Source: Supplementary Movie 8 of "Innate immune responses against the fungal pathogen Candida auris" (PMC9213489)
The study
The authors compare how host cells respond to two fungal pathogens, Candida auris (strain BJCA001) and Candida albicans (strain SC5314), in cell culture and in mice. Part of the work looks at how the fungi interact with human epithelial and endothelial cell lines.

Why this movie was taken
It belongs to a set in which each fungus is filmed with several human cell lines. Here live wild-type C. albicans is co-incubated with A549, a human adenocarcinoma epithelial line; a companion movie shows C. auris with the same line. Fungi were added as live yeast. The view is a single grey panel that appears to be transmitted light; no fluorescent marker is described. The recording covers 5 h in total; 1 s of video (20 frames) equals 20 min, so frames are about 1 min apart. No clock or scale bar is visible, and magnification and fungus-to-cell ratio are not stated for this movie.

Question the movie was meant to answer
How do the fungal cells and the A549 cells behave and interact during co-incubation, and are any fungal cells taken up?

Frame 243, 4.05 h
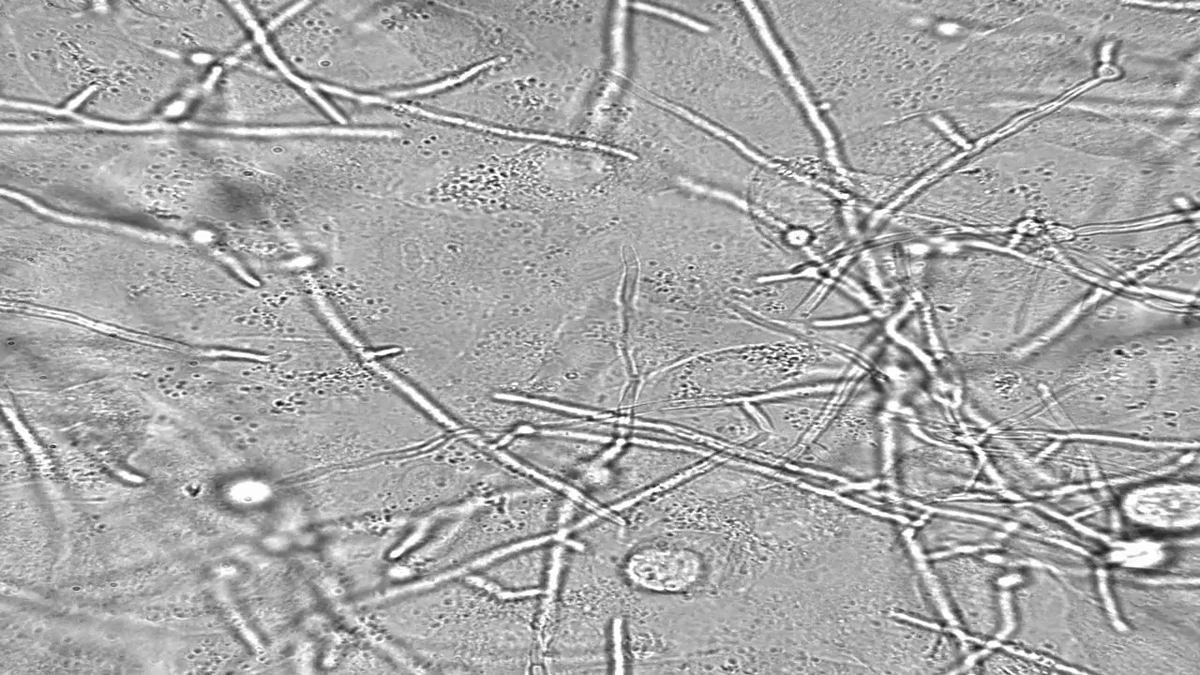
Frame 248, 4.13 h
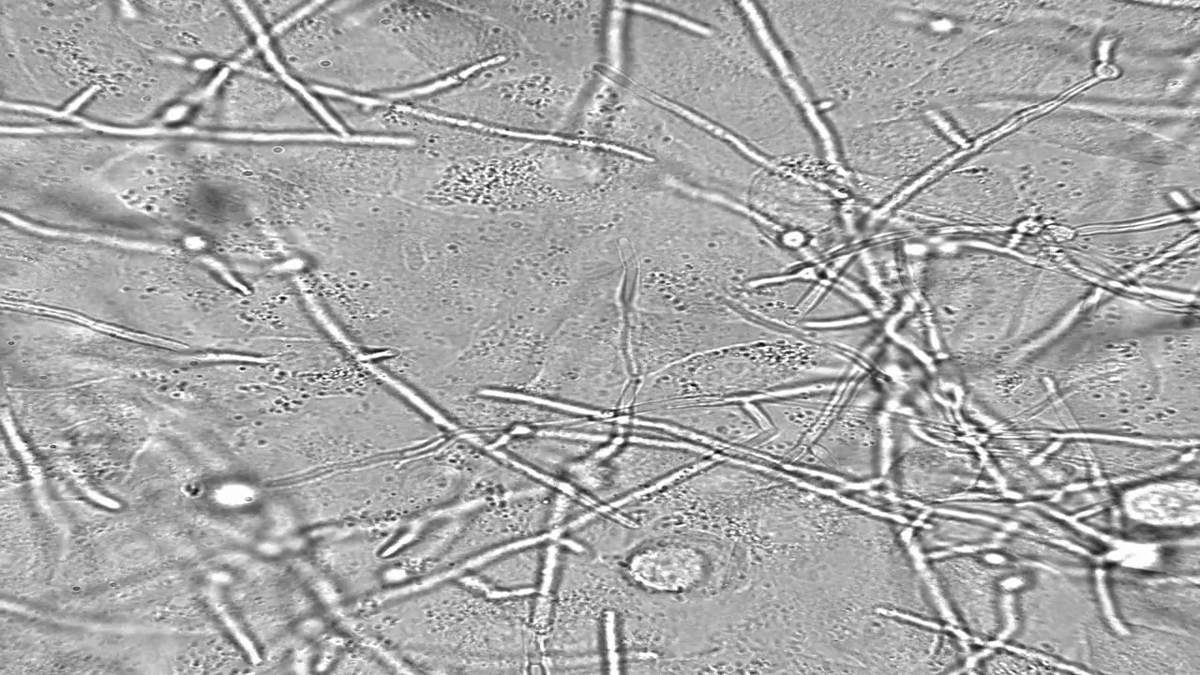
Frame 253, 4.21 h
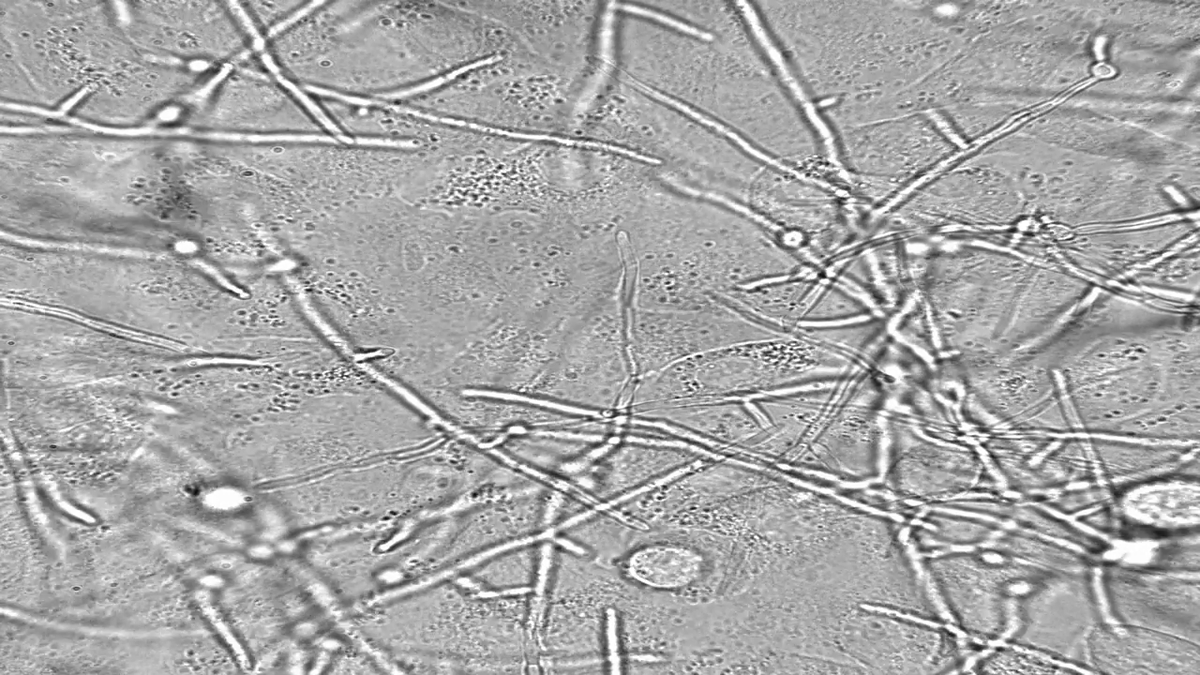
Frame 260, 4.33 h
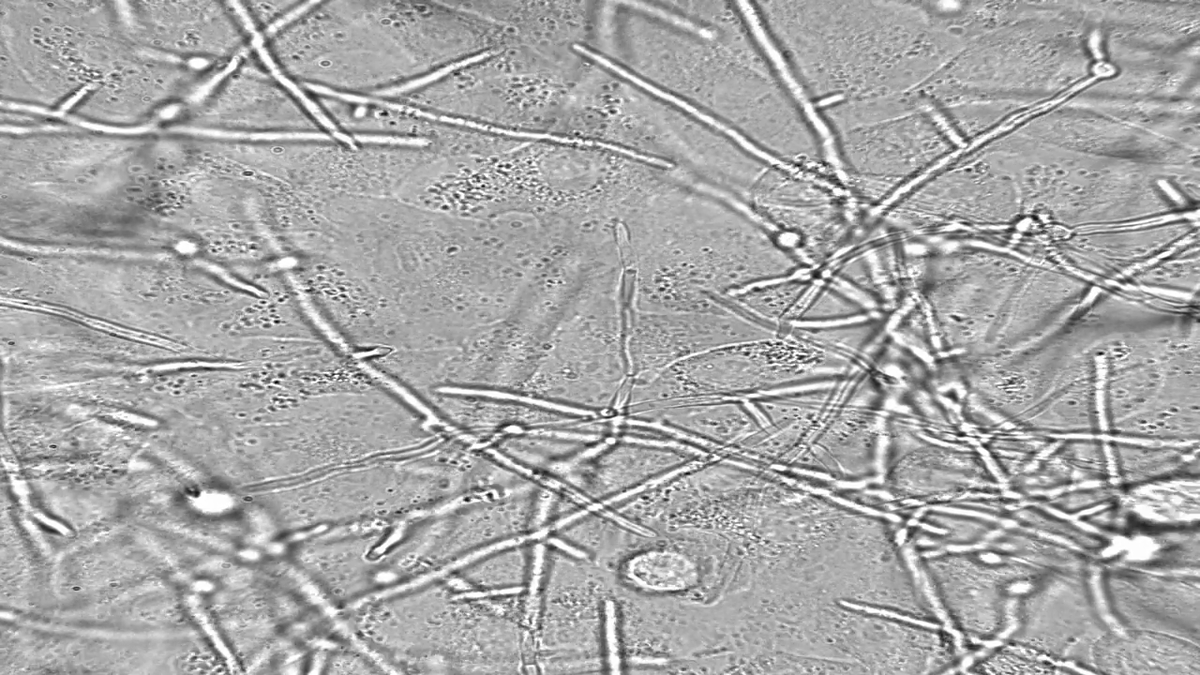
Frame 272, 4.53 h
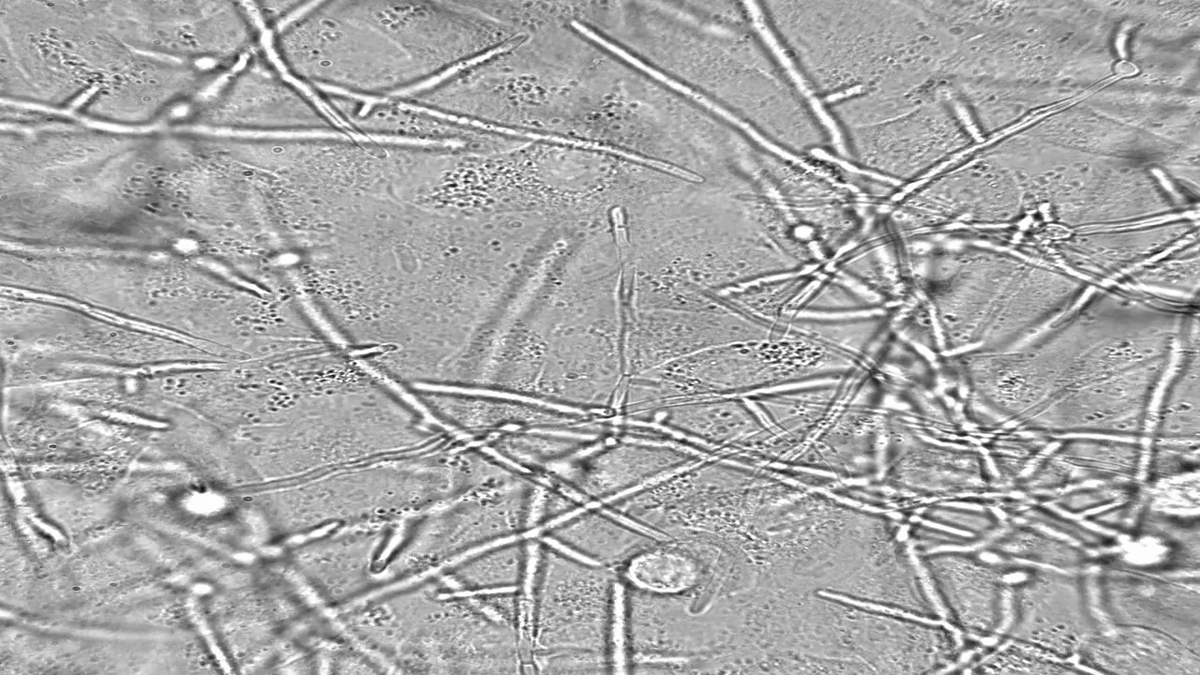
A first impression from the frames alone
A very pale hypha pushes the host margin into a finger that stays wrapped round its tip. Seen: a low-contrast hyphal outline appears inside the cell outline at about 3.95 h and reaches the margin by about 4.33 h. From about 4.35 h the margin bulges outward as a blunt finger capping the tip, and later advance nearly stops. The margin does not visibly break. Known: C. albicans hyphae can enter epithelial cells and stretch membranes around themselves. Inference: the hypha is inside or beneath the cell and meets resistance from membrane and cortex. An exit-type protrusion of intact host membrane could pass fungus to a neighbour without lysis. Being underneath the cell would look the same.

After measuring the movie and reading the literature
A fungal thread tents out a cell's edge
In one event in one movie, a Candida albicans filament crossing a human lung cell reaches the cell's edge, pushes it out into a blunt finger that does not visibly break over about 40 minutes, and the advance of that edge falls about six-fold.

The tests that would settle this, depth sections with membrane and inside/outside staining, cannot be run on these movies. What follows is one event, in one cell, in one movie.

Candida albicans invades epithelial cells by extending hyphae that can push host membrane ahead of them. Does a faint hypha late in the A549 movie do this at the cell's far edge? It looks so. The flat cell beside the round one has a smooth lower margin. A pale double line, fading from a bright hypha at upper right, lies inside the outline by frame 237 and reaches the margin at about 257-260. The margin then bulges at the tip into a blunt finger, continuous with the cell edge and without a visible break to the last frame. The edge advanced 1.2 px/frame just after contact and about 0.2 at the end, 24 px in all. One exposed hypha nearby kept 2.0-2.5 px/frame. Drift was removed and no frames repeat. The picture is probably stretched sideways about 1.5 times, so only speeds along one line should be compared.

Several results count against a broad claim. None of five other movies opened gave a second finger, though most have few readable edges. In HeLa, a pale hypha turned bright while still over the cell, then crossed a free edge with no finger; its speed was 2.7, 2.4, 1.9 and 2.1 px/frame in successive windows. So crossing an edge does not by itself make a finger. My inference, untested, is that the HeLa hypha had already come out through the surface while the A549 hypha was still covered. A pale HUVEC tip also seemed to slow with no visible host edge, so slowing need not come from a margin. C. auris showed no comparable hyphae in the frames viewed.

Seen: a static edge, displaced where and when the tip arrived, with slowing advance. Untested: whether the hypha is inside (about 60%) or beneath (about 28%), whether membrane wraps it, and whether resistance causes the slowing. Spread to a neighbour without lysis is not seen.

The source paper uses these movies only to say C. albicans is taken up and C. auris is not. The phenomenon is already published: Lachat and colleagues, with membrane labels, show outward deformation at the far membrane and wrapped hyphae stretched into gaps between HeLa cells. Slowing under resistance is known in silicone. What remains new is one unlabelled A549 example with a speed trace: real, but ordinary in kind.

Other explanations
1) Hypha beneath the cell, between it and the dish, pushing an adherent edge (about 28%). For: it seems to pass under or through the neighbour too; paleness would be equal. Against: it would be expected to slip out under the edge rather than carry it 24 px. Not excluded.

2) Host edge extends actively along the hypha, or ruffles independently (about 9%). For: another stretch of the same cell's edge, to the right, also changes shape after frame 270. Against: the finger matches the tip in place and time; following alone would not slow the tip.

3) Cause of slowing only, compatible with the above: the tip turning in z, or intrinsic slowing or branching. For: a bright crossing feature near the proximal shaft from about frame 280; the HUVEC pale tip. Untested; as likely as not to contribute.

4) Optical halo mistaken for a cap (<3%): the bright line predates the tip and joins the margin on both sides.

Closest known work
Nearest: PMC9246882 (Lachat 2022; opened, passages read). Hyphae in HeLa and Caco-2: staged 'second contact with host plasma membrane'; a clear outward plasma-membrane deformation at that stage; in non-confluent HeLa, often a continuous membrane label tightly enveloping hyphae extended into the space between cells; tunnels through successive cells. Same: the phenomenon and its non-lytic reading. Differs: cell line, labels, galectin-3. Left as new: one unlabelled A549 example with a speed trace; I found no tip-speed measurement across second contact in the passages searched.

PMC7488538 (Puerner 2020; opened, passages read): extension 0.28 um/min on the surface, 0.19 and 0.15 within PDMS of about 100 and 150 kPa. Same: slower extension under resistance. Differs: synthetic substrate, steady modest slowing.

Not opened, search excerpts only: PMC8755444 (repair against expanding hyphae); PMC8053999 (macrophages fold hyphae).

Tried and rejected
Against the reading: no repeat in 5 movies; the HeLa crossing had no finger; HeLa speed was not perfectly constant (2.66, 2.41, 1.92, 2.11 px/frame), so a fall of up to about 28% can occur on an open surface, far less than six-fold; a HUVEC pale tip seemed to slow at frames 280-300 with no visible margin, but its kymograph was spoiled by about 12 px drift; a separate part of the A549 edge moved too.
Discarded: first margin track locked onto noise (A values), redone with a tighter window; HeLa track before frame 210 locked on the margin; automatic tip track before contact too faint. Speeds in microns not given: no scale and probable pixel stretch.

